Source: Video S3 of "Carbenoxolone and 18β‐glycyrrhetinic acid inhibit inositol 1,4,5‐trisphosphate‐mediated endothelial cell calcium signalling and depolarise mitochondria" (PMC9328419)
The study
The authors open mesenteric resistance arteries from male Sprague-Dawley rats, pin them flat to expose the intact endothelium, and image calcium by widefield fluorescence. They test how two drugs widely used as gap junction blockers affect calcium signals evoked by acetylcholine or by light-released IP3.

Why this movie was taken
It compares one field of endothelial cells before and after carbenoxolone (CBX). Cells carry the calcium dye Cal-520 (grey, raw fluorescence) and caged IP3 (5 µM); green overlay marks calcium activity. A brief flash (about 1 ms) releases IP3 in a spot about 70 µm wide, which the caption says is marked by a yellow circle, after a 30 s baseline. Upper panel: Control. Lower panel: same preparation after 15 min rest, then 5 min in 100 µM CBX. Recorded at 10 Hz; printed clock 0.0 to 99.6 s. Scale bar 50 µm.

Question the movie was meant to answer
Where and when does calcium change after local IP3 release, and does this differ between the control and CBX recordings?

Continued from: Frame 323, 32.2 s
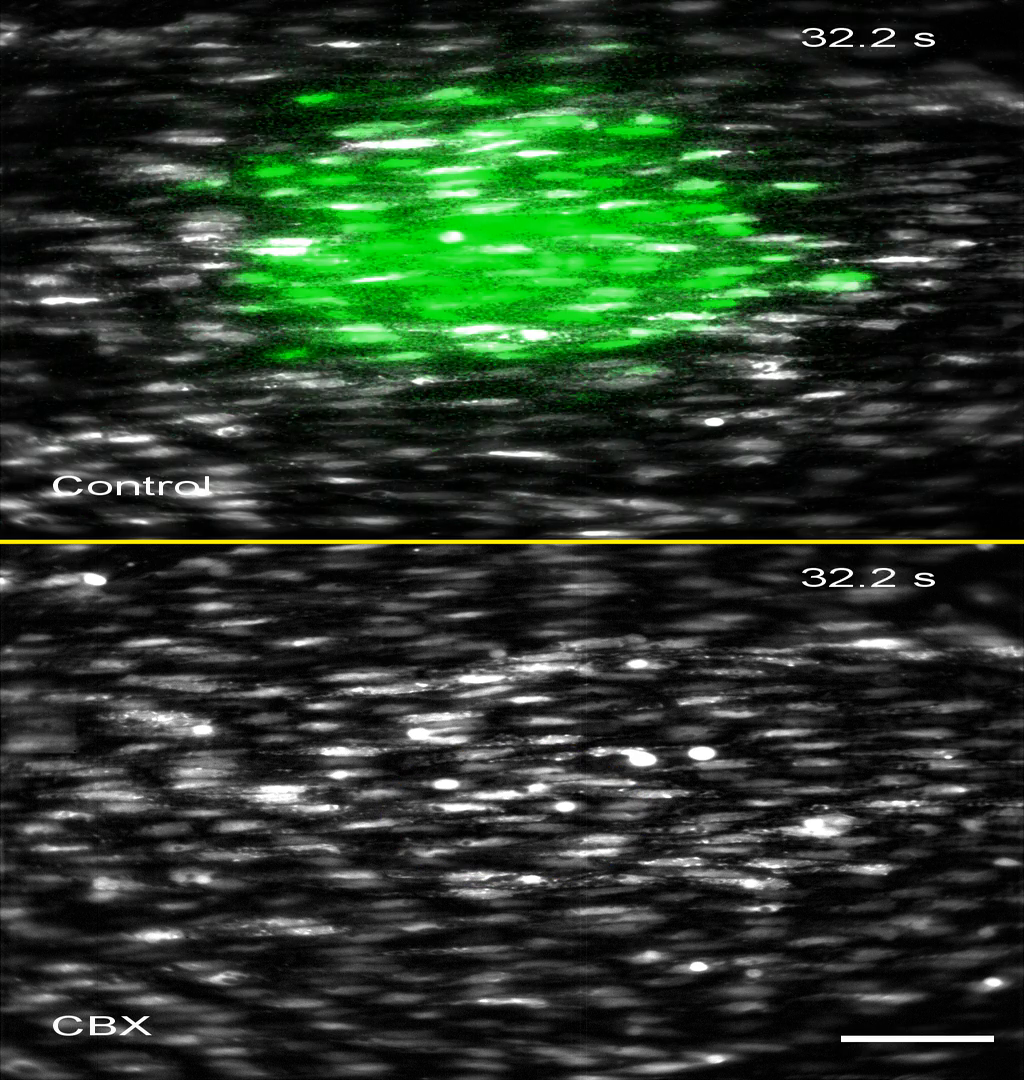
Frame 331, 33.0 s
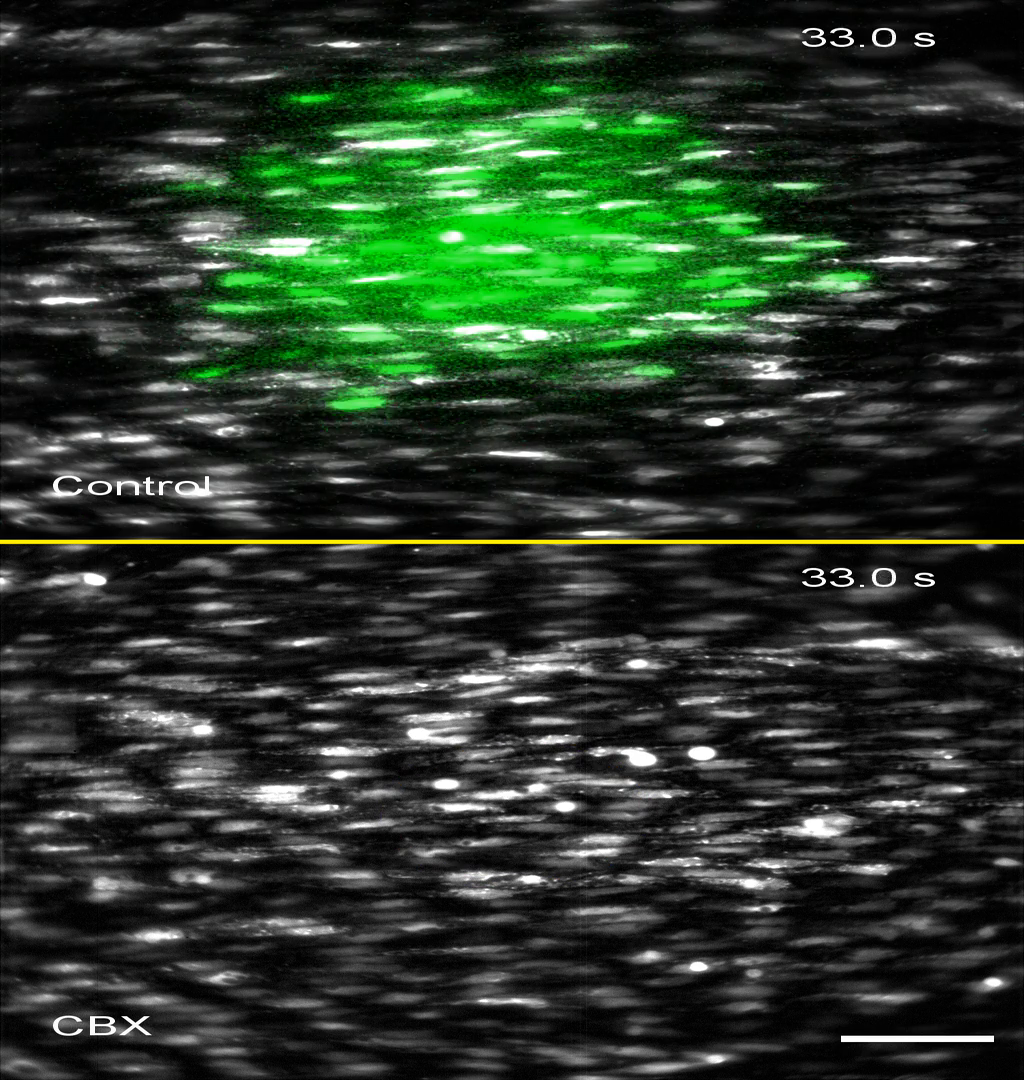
In the control sheet, endothelial cells on the quieter flank are now releasing calcium, although recruitment over the sheet as a whole has slowed: the total active area grows only about 5% in this 0.8 s. One cell beyond that rim stays nearly quiet until 32.6 s, becomes strong at one part by 32.8 s, then fills along its length by 33.0 s. This sudden ignition fits regenerative release, with calcium helping neighbouring IP3 receptors to open. Nearby, one patch fades as activity appears farther along the cell axis, suggesting a wave within a cell or handover to a neighbour. Starting more than 2 s after the flashed cells, these responses leave more time for a signal to arrive from neighbours, although weak stray uncaging with a long delay remains possible.

Earlier responders keep declining, and dark gaps widen between cells on the more responsive flank, while the brightest core cells stay near the display ceiling. Clearance and recruitment therefore overlap.

After CBX, flashed and surrounding cells remain silent, 2.4 s after control release began.

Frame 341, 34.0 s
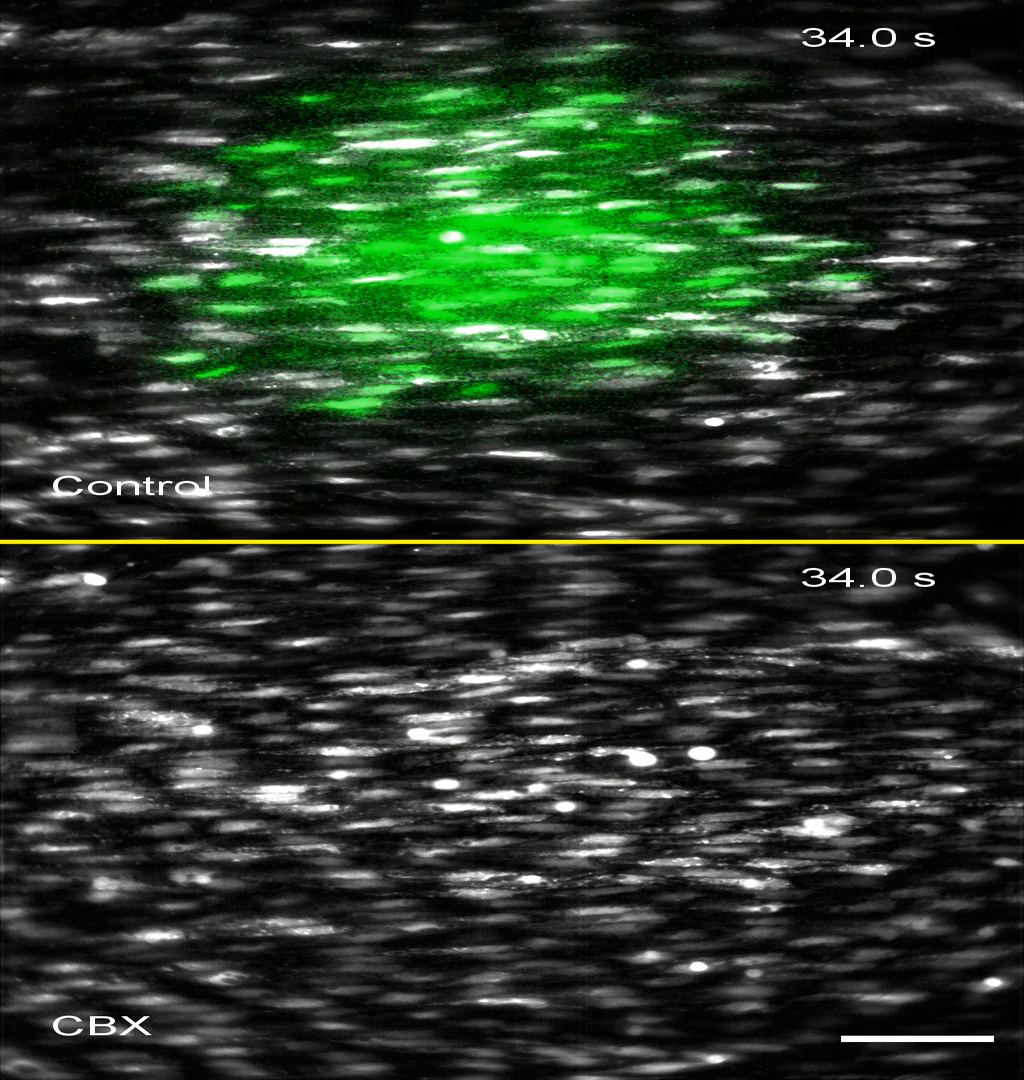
In the control sheet, late recruitment continues at the edge, now mainly at the end opposite the earlier isolated responder. Two cells there are quiet at 33.2 s, visible by 33.6 s and stronger by 34.0 s, tens of micrometres outside the spot. Another nearby, already lit at one part, fills along its length by about 33.4 s, again as expected if calcium helps IP3 receptors fire along the reticulum. A signal moving along the aligned cells would cross fewer junctions per micrometre, yet activity by now reaches as far across the responsive flank as along the cell axis, about 110 µm from the centre of the spot. Alignment is therefore not clearly steering the spread.

On the quieter flank, the cell that ignited by 33.0 s lengthens its active zone, and a separate cell nearby responds from about 33.6 s, so recruitment remains patchy. Meanwhile the isolated early responder fades and the densest overlay contracts toward the core. Release there is probably falling behind pumping, with the least IP3-exposed cells declining first.

After CBX, flashed and surrounding cells remain silent, 3.4 s after control release began.

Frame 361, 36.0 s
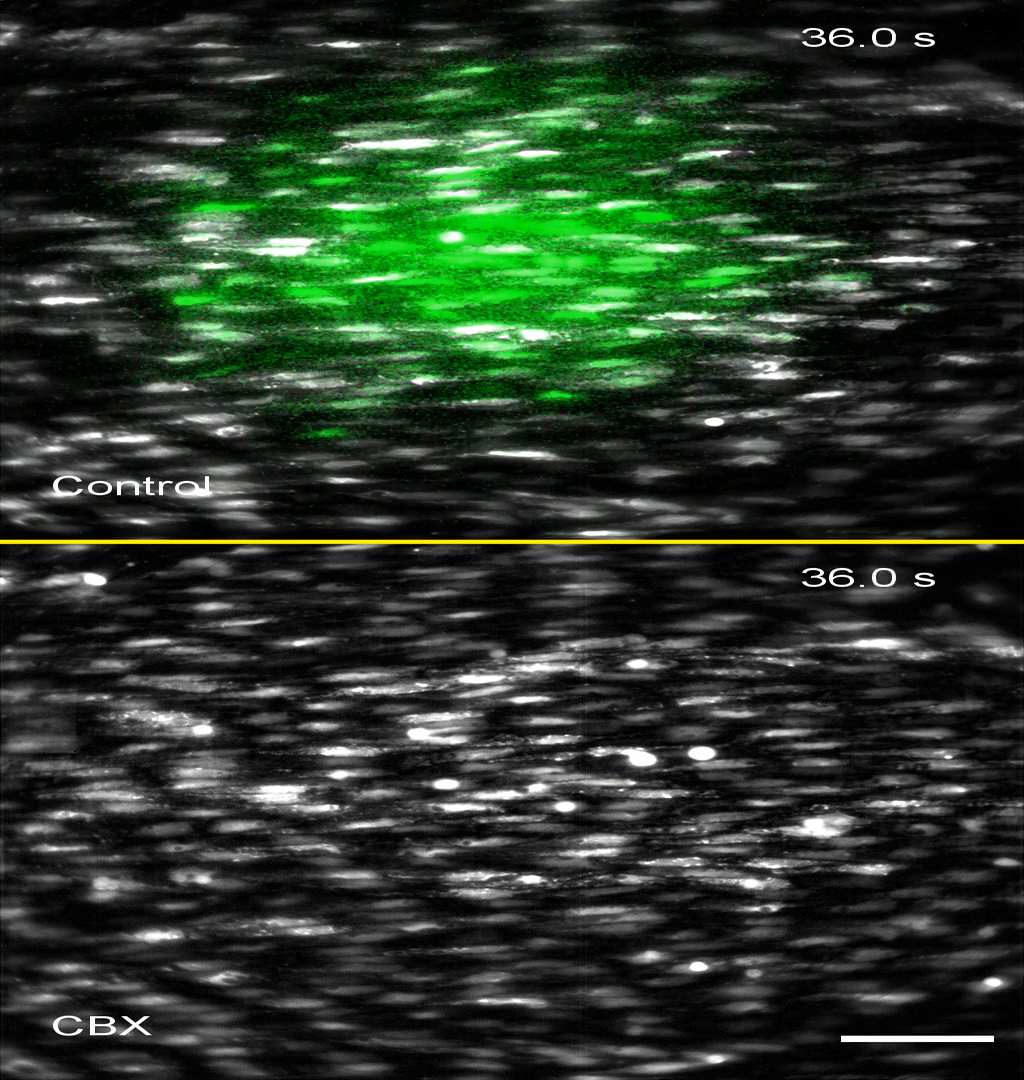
In the control sheet, the response is turning into brief transients moving through the edge while the flashed core stays high. On the quieter flank, the cell that ignited by 33.0 s fades over the next two seconds. As it fades, a small signal appears from about 35.2 s in a cell roughly 20 µm farther out and strengthens, and another cell along that flank also ignites. This late, short outward step suits a relay between neighbours, by IP3 or calcium through junctions or by regenerated IP3, better than the earliest distant responses did. Delayed firing to weak stray uncaging is still possible.

At the late-recruited end, new cells fire close to the active zone while those lit by 34.0 s dim. The margin as a whole fades to about 35 s, then begins to brighten again by 36.0 s. Edge cells may hold too little IP3 to keep their stores open, so pumps clear the calcium soon after each release, whereas core IP3 may sustain release. The core is still near the display ceiling, so a partial decline could be hidden.

After CBX, all cells remain silent, 5.4 s after control release began.

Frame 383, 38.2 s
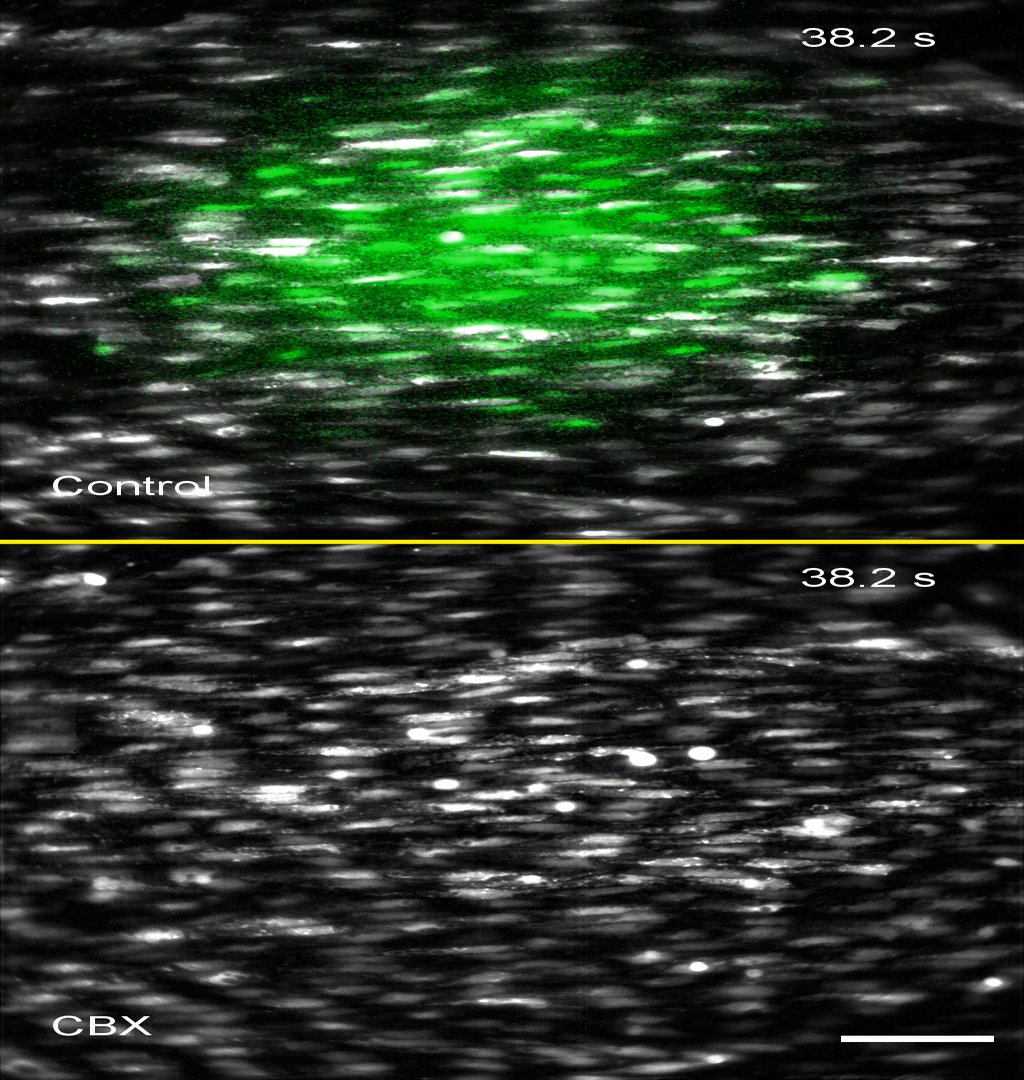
In the control sheet, many endothelial cells outside the spot are firing a second time, while the flashed core subsides. The margin, which had faded to a low at about 35 s, brightens again to a second peak near 37.6 s. The new signals lie in cells that had already fired, on the responsive flank, at the late-recruited end and in the isolated early responder, which lights again from about 37.2 s, roughly 6 s after its first release. Their stores must have partly refilled, with enough IP3 still present or newly made to reopen the receptors. The loose synchrony could mean coupling, or simply similar refilling times after a shared start.

Late responses are also passing through the quieter flank. The cell active there at 36.0 s fades, an adjacent cell responds from about 37 s, and a third, farther out, is strong by 38.2 s. This handover covers roughly 20 µm in about 2 s, a pace that a relay between neighbours could support; independent firing is not excluded. Beyond one end, a small patch ignites well outside the rim.

After CBX, all cells remain silent, 7.6 s after control release began.

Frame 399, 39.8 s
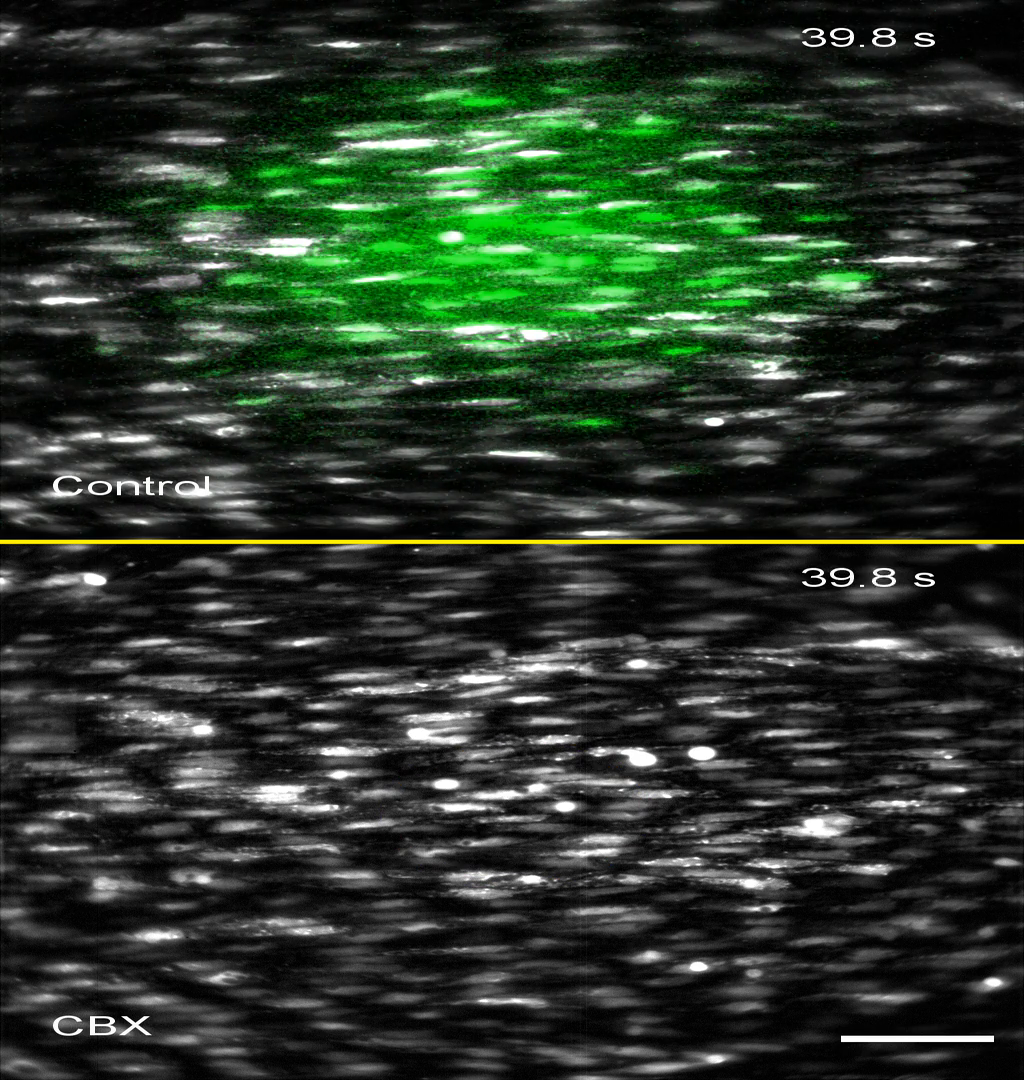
In the control sheet, endothelial cells are still joining at the margin while the core slowly recovers. On the quieter flank, toward one end, a cell quiet until about 38.8 s becomes visible by 39.0 s and strong within a few tenths of a second. An active cell roughly 30 µm nearer the spot fades over the same interval. Relay between neighbours could link them, but delayed independent firing could give the same sequence.

Farther along that flank, the outermost responder stays active, its signal shifting several micrometres along the cell before weakening. This fits a wave moving along the reticulum as release sites behind it close. On the responsive flank, one cell brightens as others dim; it had fired within the first second or so after the flash, so this is a second release, and the wider second round is already fading around it. The small patch beyond one end largely disappears, and core overlay thins between cells, suggesting that pumps are gaining on release.

After CBX, all cells remain silent, 9.2 s after control release began.

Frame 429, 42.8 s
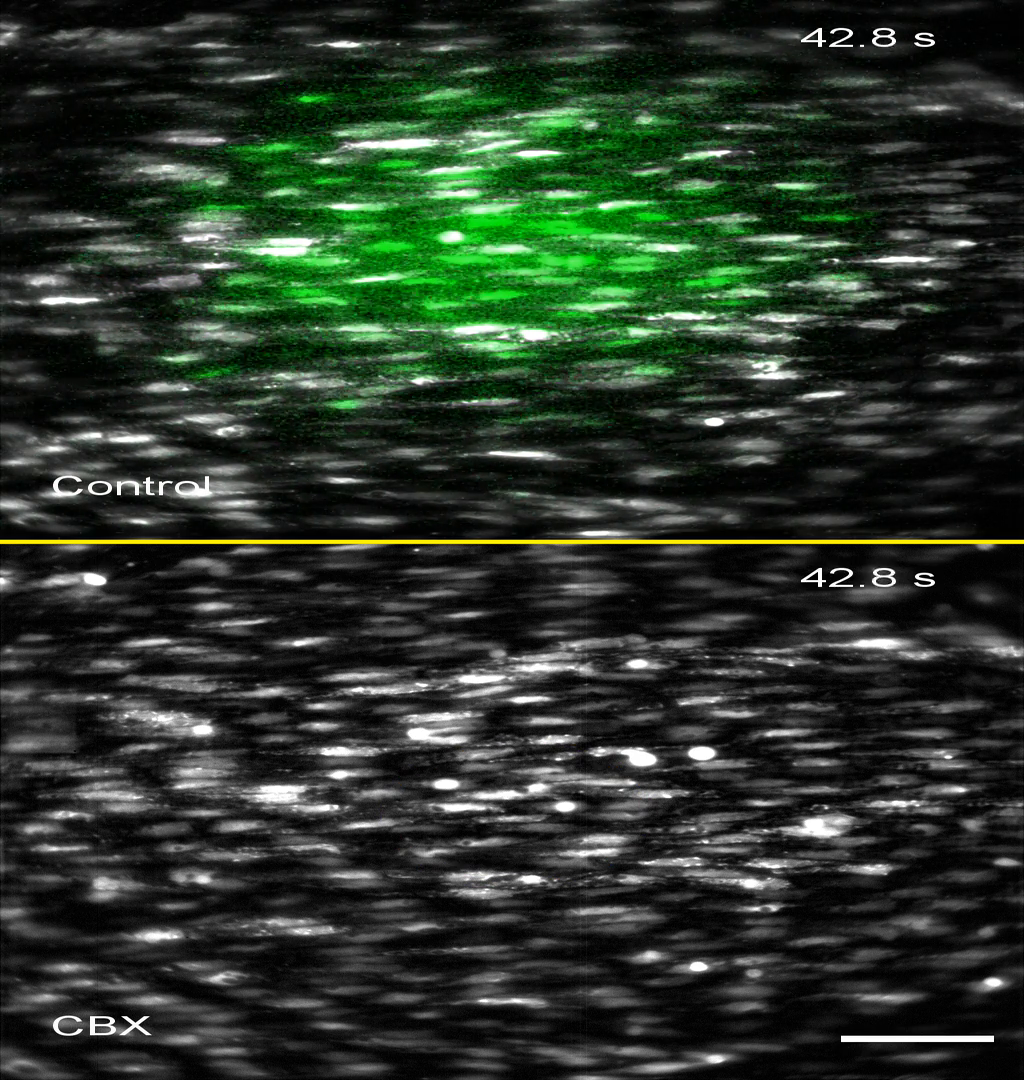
In the control sheet, margin cells are still firing one at a time, several of them for a second time, while the overall signal recedes toward the core. Toward one end of the responsive flank, well outside the spot, a cell is faint at 40.4 s, strong by 40.8 s and still active at 42.8 s. It had also fired about 9 s earlier, in the first spread, so its store has refilled and been reopened. Lingering or newly made IP3 in that cell could do this without any fresh signal from the spot.

On the quieter flank, the outermost responder fades by about 41 s, and between 42.4 and 42.8 s the cell that ignited there by 33.0 s begins a second release. It lies inward of the responder that has just faded, so late firing does not run strictly outward; each cell seems to follow its own recovery time. The strong cell at one end also dims, and gaps widen around the core, consistent with pumps gradually outpacing release.

After CBX, all cells remain silent, 12.2 s after control release began.

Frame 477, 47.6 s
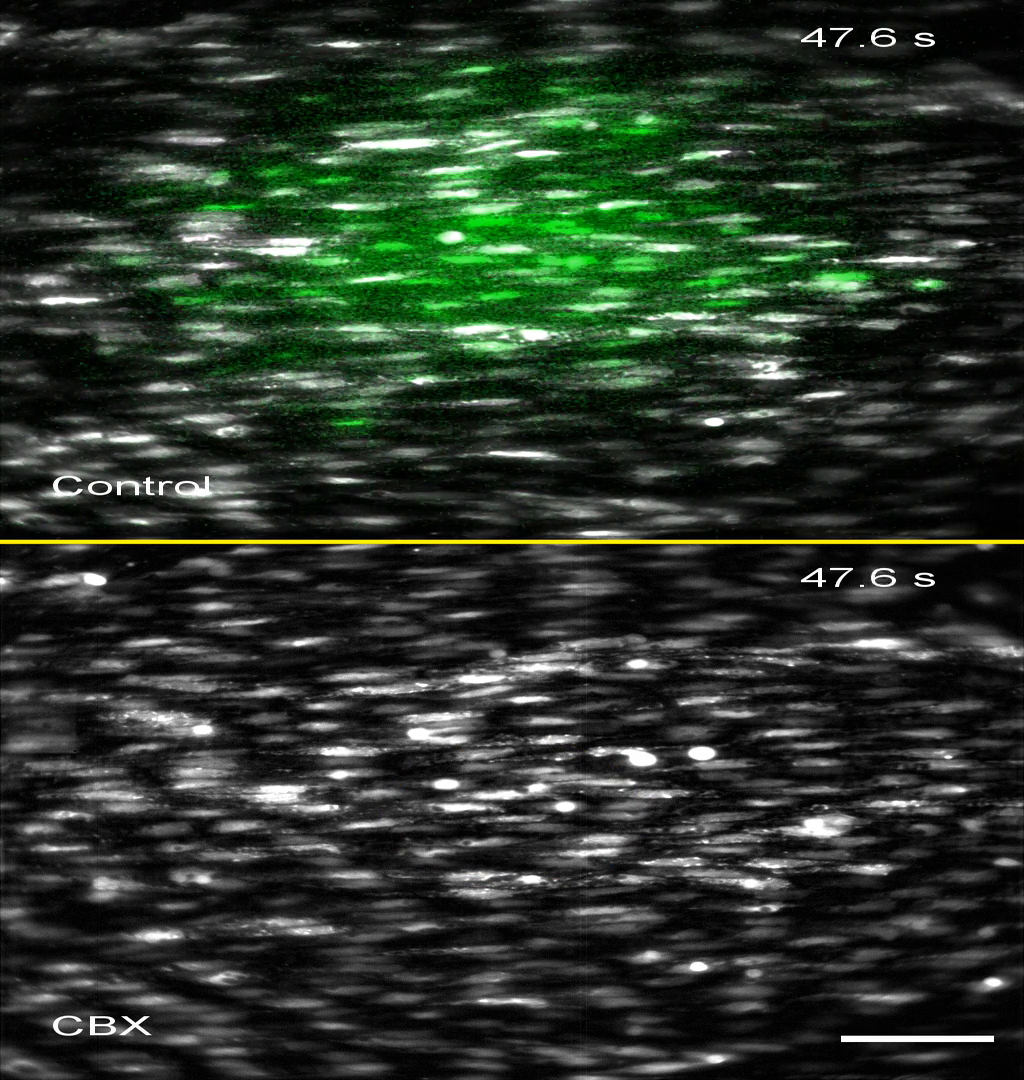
In the control sheet, cells still fire, many of them repeatedly, around a core that is slowly clearing calcium. On the quieter flank, the cell firing for the second time fills along its length by 43.6 s and fades by about 46 s. A narrow cell roughly one cell-width farther out is active at 47.6 s. That short step and delay of a few seconds could reflect relay between neighbours, with stores renewing the signal, but independent firing is equally possible.

Beyond one end, the farther of two cells lights first, by 45.2 s, and the nearer joins by 46.0 s. The nearer is the isolated early responder, now in its third release, 7-8 s after its second. The inward order and this regular spacing argue against a simple outward relay there; each cell's store refilling probably sets the timing. At the opposite end, cells that had fired earlier brighten again from about 44 s and stay active for a few seconds.

Core overlay thins further, though several cells remain strong, so their release or slow IP3 removal probably still offsets pumping.

After CBX, all cells remain silent, 17 s after control release began.

